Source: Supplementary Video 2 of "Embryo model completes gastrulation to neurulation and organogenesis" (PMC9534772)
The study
The authors aggregate three kinds of mouse stem cell in microwells: embryonic stem (ES) cells, trophoblast stem cells, and ES cells induced to express GATA4 (standing in for extraembryonic endoderm). They culture the resulting structures, called ETiX embryoids, for up to 8 days and compare them with natural mouse embryos.

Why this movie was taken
It is live imaging of one ETiX embryoid at day 8, after stationary culture and a last day in rotating bottles; Video 1 has the same caption. Single panel. The image looks like transmitted light with an orange tint; no fluorescent marker is mentioned. Most embryoids in the study came from wild-type CD1 cells, but the line used here is not stated. Nothing in the frames is labelled, and there is no clock or scale bar. Frame interval and duration are not given; about half of the 597 frames are duplicates. Orientation is not stated.

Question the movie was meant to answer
Does any part of the live embryoid move, and if so where and in what pattern over time?

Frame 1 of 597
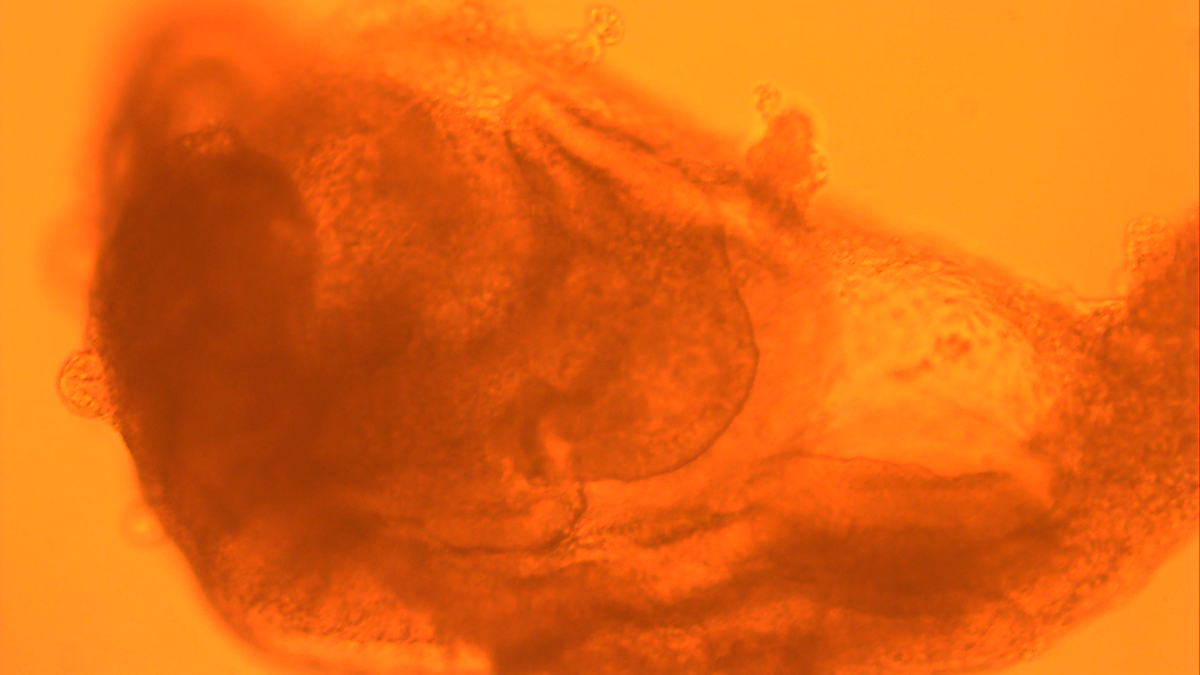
The ETiX embryoid is a self-organised embryo model at day 8. The ES cells supply the embryo proper, the GATA4-induced cells stand in for the visceral endoderm that lines the yolk sac, and the trophoblast stem cells stand in for extraembryonic ectoderm. Here a thin, cellular outer layer, probably yolk sac, encloses folded tissue and a clearer, probably fluid-filled space. Within it, a rounded lobe with a smooth, sharp border looks like a continuous epithelium, perhaps part of a head fold, though orientation is unknown. Contrast comes from absorption and scattering, so the very dark mass at one end is thick or compact tissue, and its cell type can't be read from darkness.

In natural mouse embryos of about this stage, the heart forms beneath the head folds and begins to beat before circulation is established. Calcium waves spread between coupled cardiomyocytes and drive sarcomere shortening, giving a local, rhythmic contraction. The movie tests whether any embryoid tissue does this; drift or medium flow would instead carry the tissue along passively, without a regular, local rhythm.

For now the embryoid is structurally organised and its outer layer looks largely continuous, with a few rounded cell clusters attached outside, possibly shed cells. One frame cannot show beating; the dark mass and its border are worth watching.

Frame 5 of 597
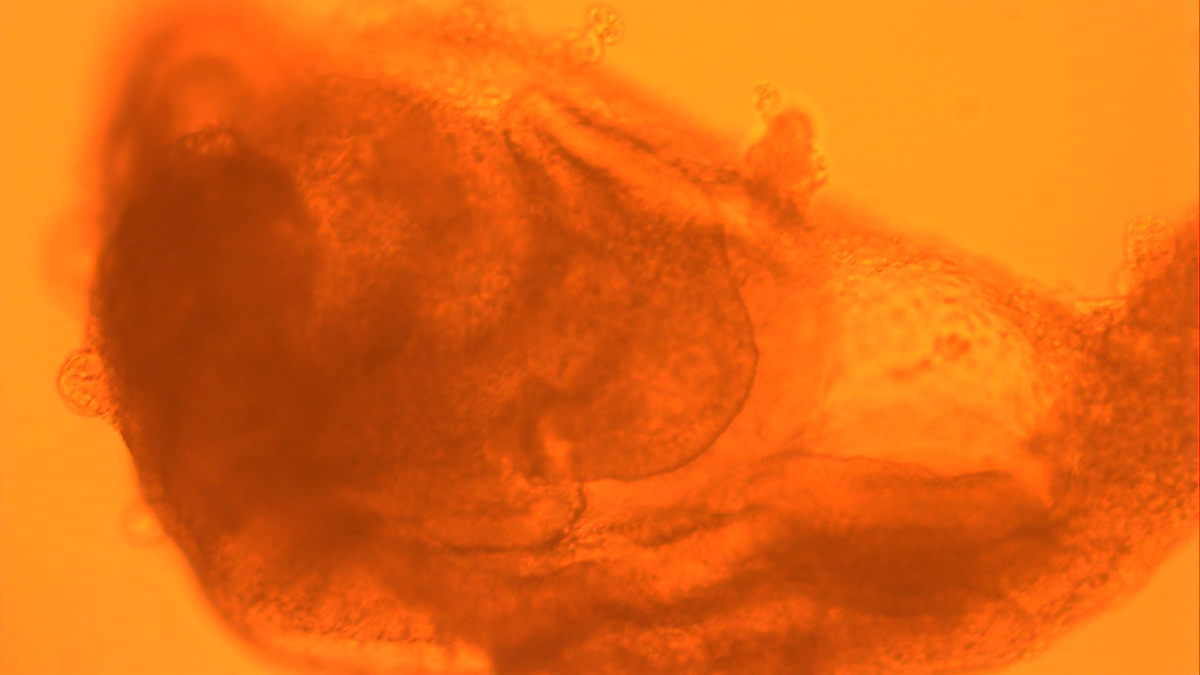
A patch of tissue inside the embryoid is deforming locally, which points to force generated by cells rather than passive drift. The paler, granular tissue beside the dense mass changes its texture progressively over these few frames, and its lower part darkens as if tissue were thickening or sliding across the light path. Meanwhile the smooth-edged lobe, the wall of the clear space and the attached outer cell clusters stay in place. Flow or a stage shift would have carried these along too, and refocusing would have blurred or sharpened neighbouring structures.

A contracting myocardium would probably produce this, with coupled cardiomyocytes shortening together and pulling on adjoining layers, so the tissue that moves need not itself be muscle. So far only one direction of change is visible, without a return. This could be part of a contraction or a relaxation, and rhythm, and therefore beating, is not yet shown.

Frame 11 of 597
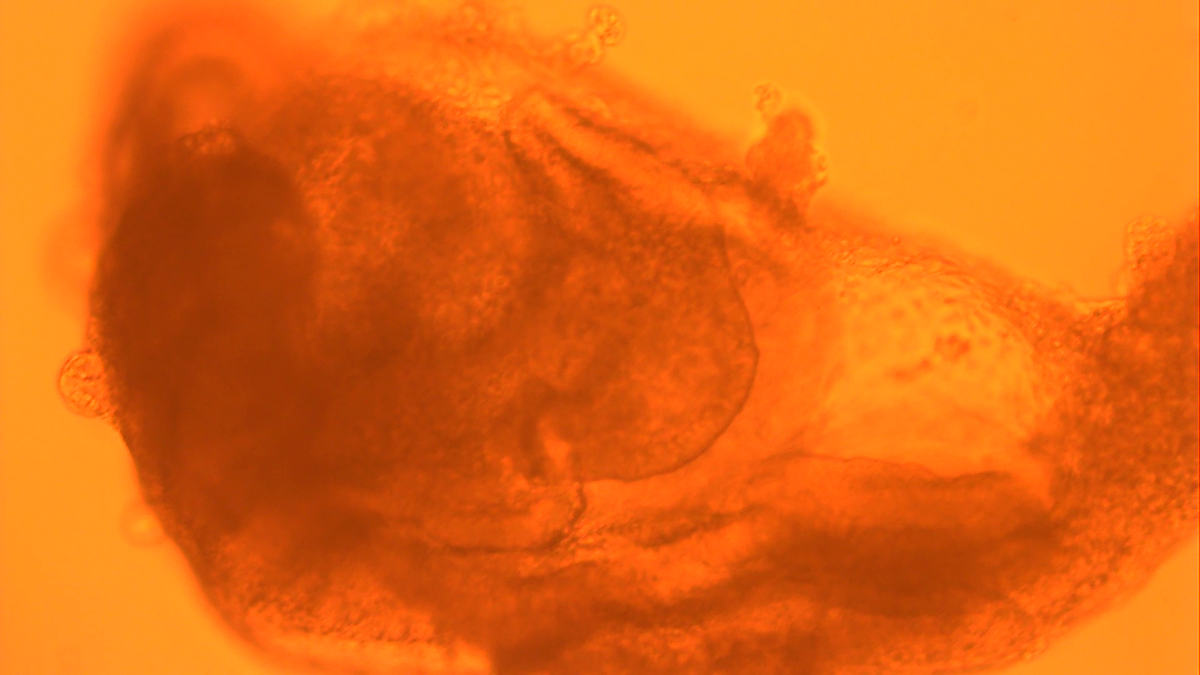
The embryoid's moving patch has nearly come to rest. The granular tissue beside the dense mass finishes its change by about frame 7 and then hardly alters, and the darker tissue below it keeps its shape. The outer wall flanking the dense mass eases slightly inward as the patch settles, so the deformation reaches beyond the granular tissue. The smooth-edged lobe and the wall of the clear space hold their positions, and the earlier deformation has neither continued nor reversed.

If cardiomyocytes drive this movement, the pause could be a held contraction, when calcium is still high and myosin keeps the sarcomeres short. It could equally be the rest between beats, after calcium has been cleared, mostly by transport out of the cell if these are immature heart cells. The frames can't separate these, because the direction of the first movement was ambiguous. A fast-then-quiet sequence would fit a beat, but a single passive shift that then stops would look the same. A return of the tissue followed by a repeat would be the evidence for rhythm.

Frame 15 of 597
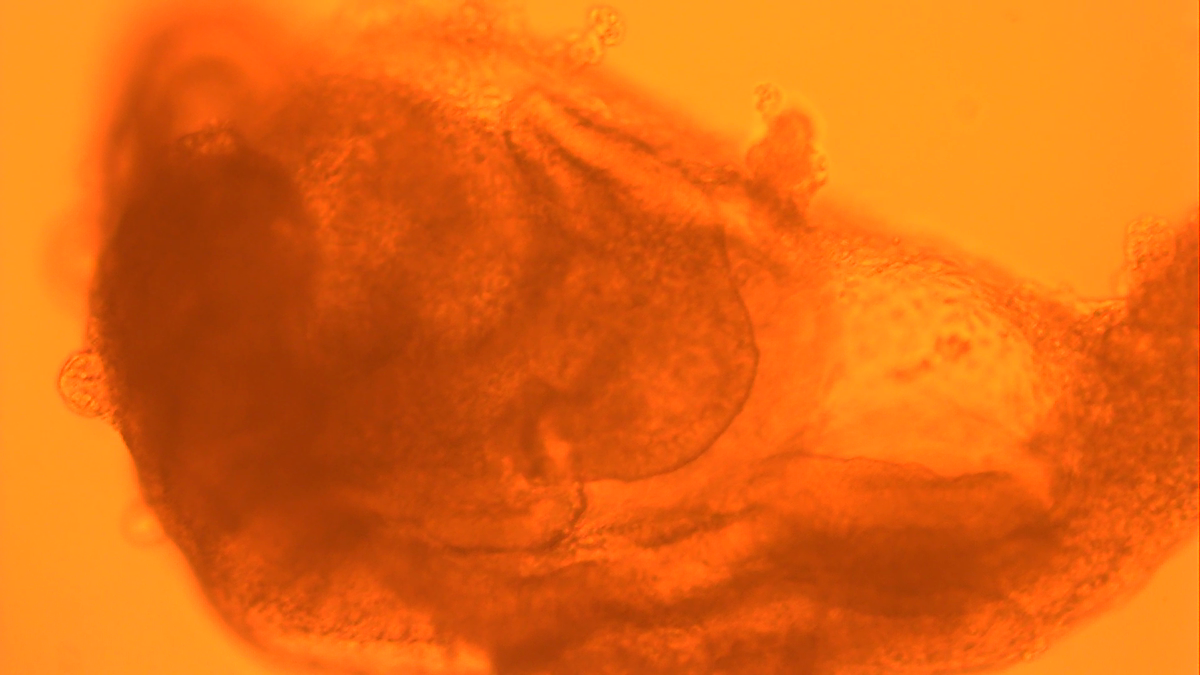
The embryoid's moving patch stays essentially at rest. The granular tissue beside the dense mass keeps its texture, and the darker tissue below it keeps its shape, with any remaining change no larger than the variation between neighbouring frames. The smooth-edged lobe and the wall of the clear space are still too, so the earlier deformation has not visibly reversed.

If cardiomyocytes drove that movement, the longer pause fits slightly better with rest between beats. In early mouse hearts, cells usually spend longer waiting for the next pacemaker depolarisation than holding peak shortening. That preference is weak, because the frame interval is unknown and only one movement has been followed by one pause. A single passive settling of the tissue also remains possible, and rhythm is still not shown.

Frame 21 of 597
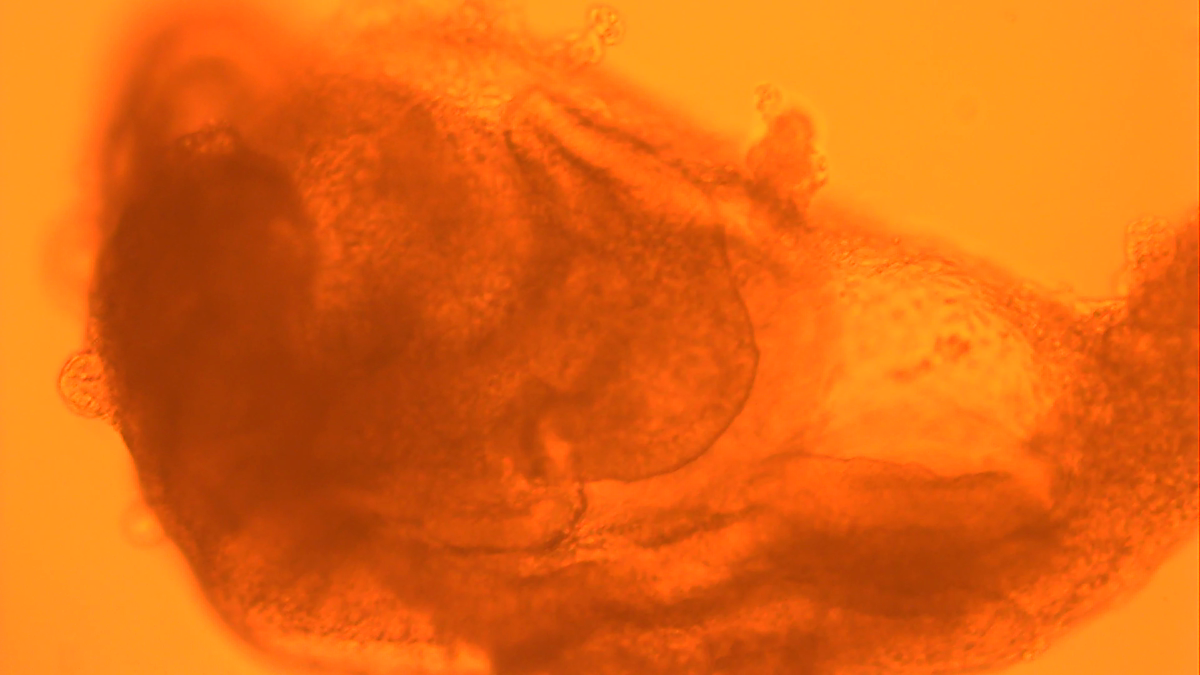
The embryoid's resting patch has begun to move again, in the same place as before. After a still start, the granular tissue beside the dense mass shifts progressively from about frame 17 and is close to full displacement by 21. Its pale centre becomes streakier, a darker fold-like edge emerges near its upper margin, and the adjoining border of the dense mass looks crisper. The outer wall on the far side of the dense mass is pushed slightly outward at the same time. The smooth-edged lobe, the clear space and the outer clusters near it hold still, so the force acts at one end and its neighbours are carried along.

A second episode after a pause weakens the single passive settling considered earlier. It fits coupled cardiomyocytes, probably in a nearby heart-like region, shortening or relaxing and dragging or tilting the neighbouring layers. The sharper edges could be tissue moving through the focal plane, so they need not mark muscle itself. Whether this returns the first displacement or starts a new contraction is unclear, and two episodes do not yet establish a regular rhythm.

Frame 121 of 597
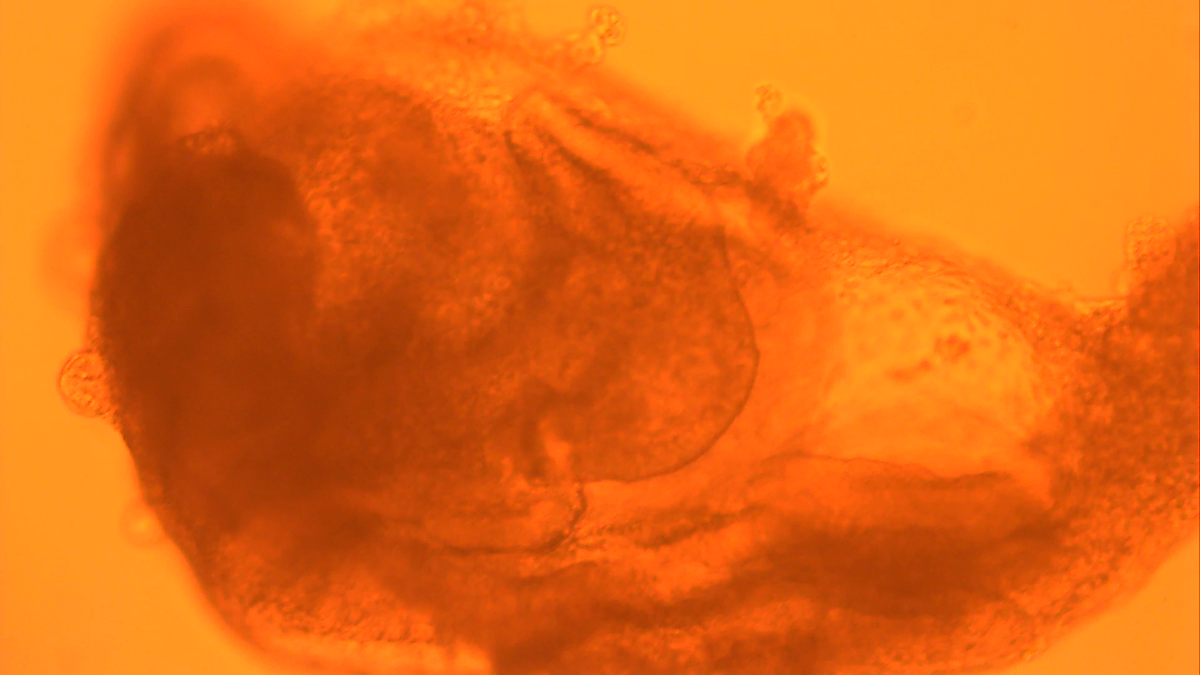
The embryoid's moving patch is now cycling: the tissue is displaced, comes back and is displaced again, as a beating myocardium would do. The granular tissue beside the dense mass reaches full displacement near frames 22, 41, 61, 80, 100 and 120, a cycle of 19-20 frames with no beat missing. In the last cycle it loses its streaky look by about 104, stays nearly still until about 114, then regains the streaks and the sharper adjoining border by 120-121. The rate in real time is unknown.

The long quiet phase is probably diastole and the brief streaky state, about 5 frames at half height, is probably peak shortening, so the first movement was likely relaxation and the second a new contraction. The complete return argues against passive settling. Pacemaker-like cells probably restart each calcium wave, and elastic neighbouring tissue helps restore the shape. The outer wall flanking the dense mass is pushed outward with every beat and springs back just after the patch does, so it is probably carried passively. The smooth-edged lobe hardly moves and there is no obvious rundown. Cardiac identity is still inferred from motion alone.

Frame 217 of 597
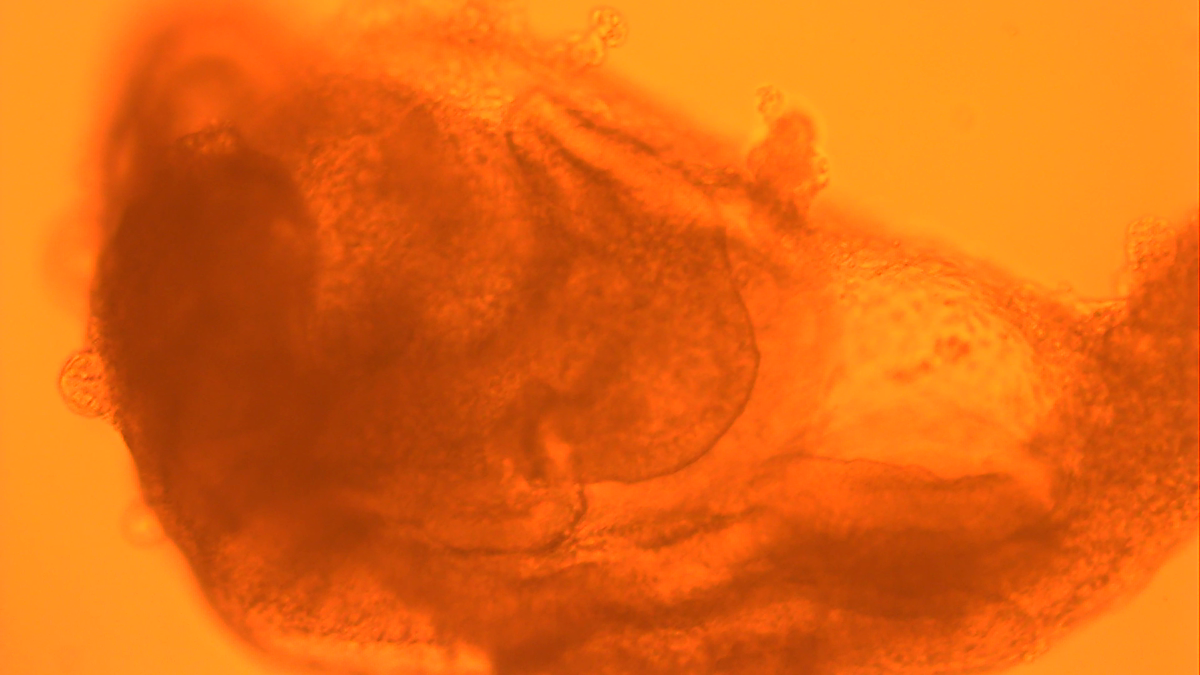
The embryoid's moving patch is still cycling at about the same pace, as expected of a tissue that generates its own rhythm. The granular tissue beside the dense mass is fully displaced near frames 139, 159, 179, 199 and 218, so no beat is skipped. In the last cycle it loses its streaky look by about 202, stays nearly quiet until about 213, then regains it by 217.

A preserved rhythm suggests that the driving cells keep restoring their ion gradients and clearing calcium between contractions. In natural mouse embryos, the first heartbeats rely on calcium movement across the cell membrane, through NCX1 and L-type channels, and release from internal stores becomes necessary only after looping is under way (PMC5059139). Gap junctions probably spread each wave without nerves. That mechanism is inferred here, as is the assignment of the brief streaky phase to shortening.

The lobe and the clear space keep their shape and hardly move. The outer wall flanking the dense mass and the folds beside the patch are nudged away from it with each beat and return, so the force reaches its neighbours without visibly remodelling them. No stream of cells is visible, so the movement shows contractility but not circulation.

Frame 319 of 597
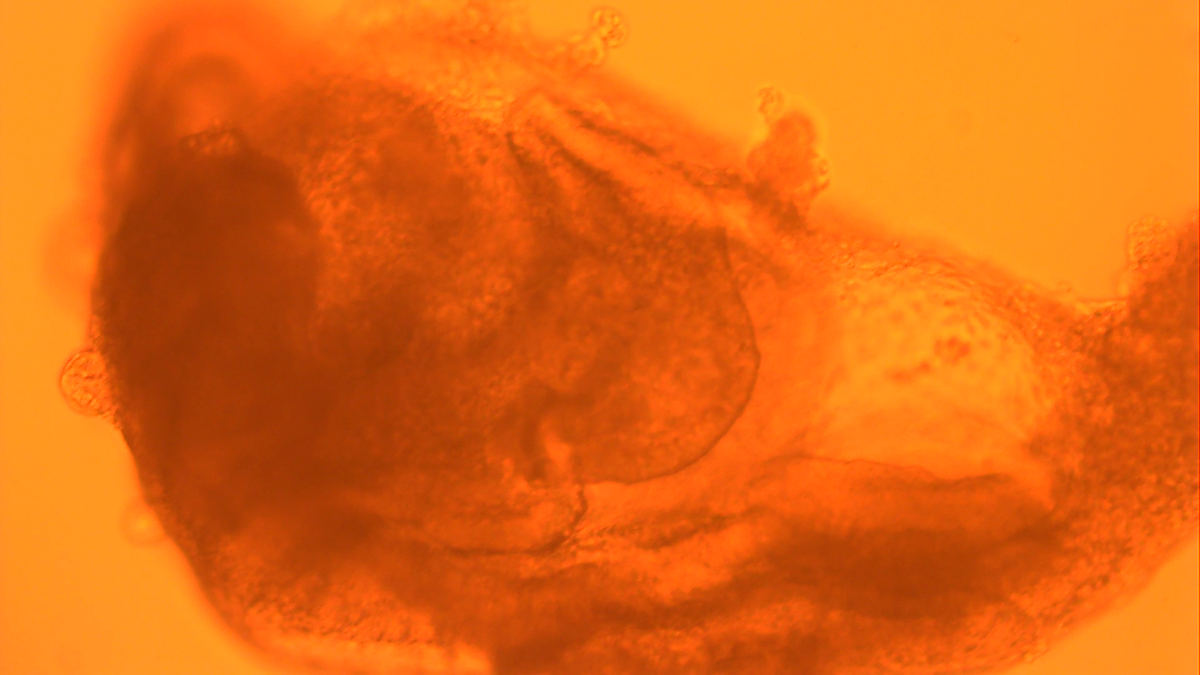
The embryoid's moving patch keeps beating in the same place, with the same sequence at about the same pace, so the contractile tissue is still both active and able to relax. The granular tissue beside the dense mass loses its streaky look between about frames 299 and 304 and stays nearly quiet until about 311. It then regains the streaks and the dark fold-like edge by 317, and has begun to soften again by 319. The streaky state lasts only a few frames and is already receding, which fits a brief peak of shortening rather than a held one, though shortening and relaxation still can't be assigned for certain.

If cardiomyocytes drive this, falling calcium would probably be releasing myosin from actin at 319, while elastic neighbours help restore the layer's shape. The smooth-edged lobe, clear space and outer layer show no lasting change, so many beats have left the architecture intact, and the activity shows no obvious spread or weakening.

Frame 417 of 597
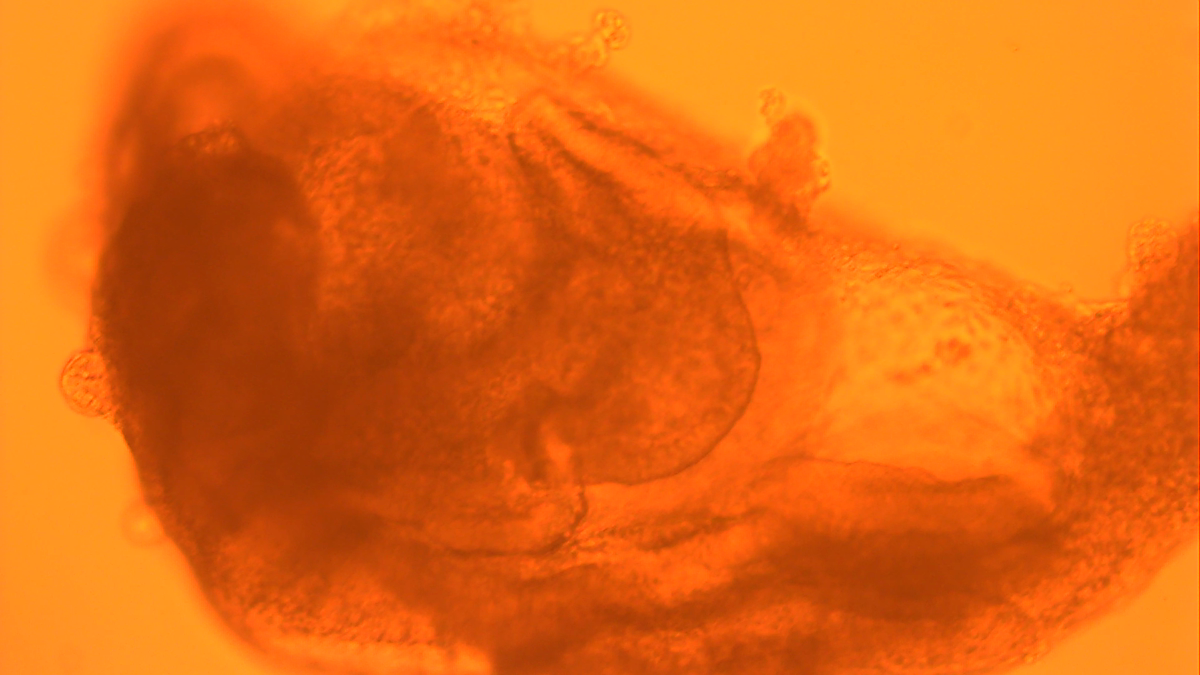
The embryoid's moving patch keeps beating with a steady rhythm, so whatever sets its pace has held its timing. The granular tissue beside the dense mass is fully displaced near frames 337, 358, 378, 398 and 418, five cycles of about 20 frames with none missing. In the last one it has its streaks and fold-like edge at 397, loses most of them by 401-402 and stays nearly quiet until about 412. It starts to shift by 415 and is close to the 397 state again by 417.

If this is heart muscle, such regularity suggests one dominant pacemaker region with well-coupled followers, because competing pacemakers would tend to make the beat irregular. In early mouse hearts, ion channels and exchangers in the cell membrane supply the calcium transients before internal stores become essential (PMC5059139); none of these is seen here.

The tissue's similar excursion gives no clear sign of fatigue. The smooth-edged lobe and clear space keep their shape and position within each beat. The outer wall flanking the dense mass still rides outward and back with the patch, so the beat is felt at that end of the embryoid and fades toward the other.

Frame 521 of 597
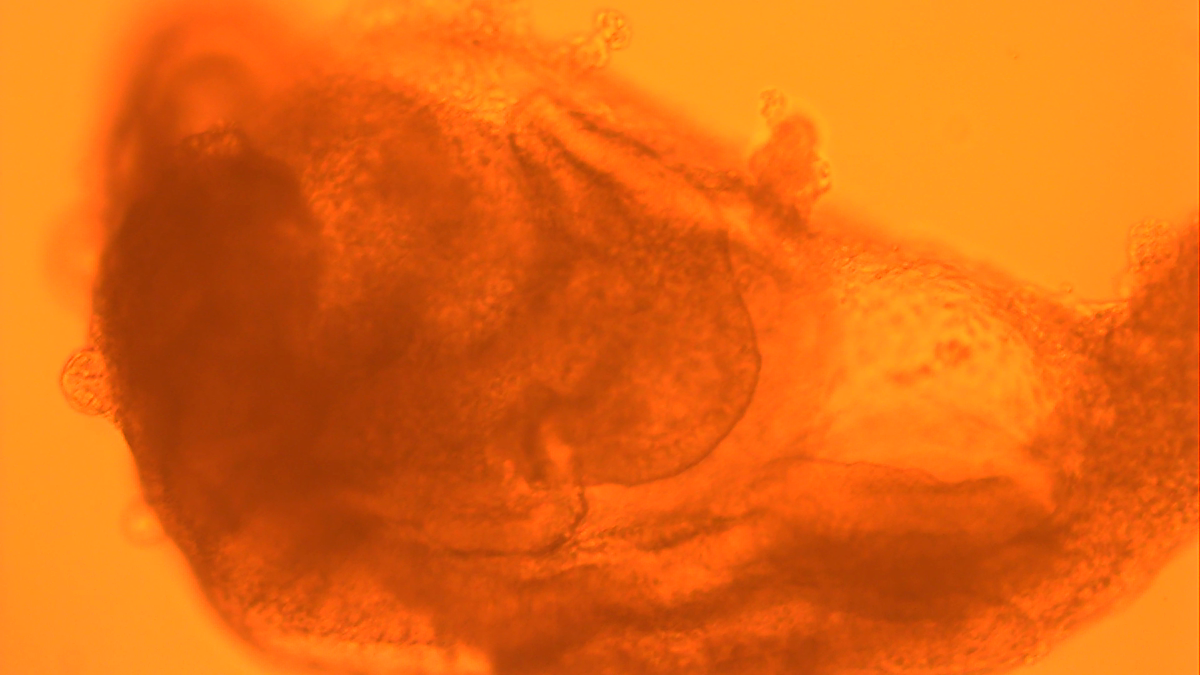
The embryoid's contractile tissue is still beating in the same place at close to the same pace, so the rhythm has outlasted many cycles without obvious weakening. The granular tissue beside the dense mass is fully displaced near frames 438, 459, 478, 499 and 519. In the last cycle it is still partly streaky at 501, is soft by 503-506 and changes little until about 513. It begins to shift by 516, is streaky again at 519, and has started to soften at 521. The current frame therefore differs from 417 because it catches a later phase of the beat, not because the tissue has been remodelled.

The brief streaky state and longer quiet state still favour short contractions separated by rest, with calcium probably cleared quickly each time. In natural mouse embryos of comparable stage, the heart is the main tissue that beats spontaneously, while skeletal muscle has not yet differentiated. That strengthens the cardiac reading, though no marker confirms it here. The smooth-edged lobe and clear space keep their shape, while the outer wall flanking the dense mass and the folds beside the patch continue to be pushed aside and recoil with each beat.

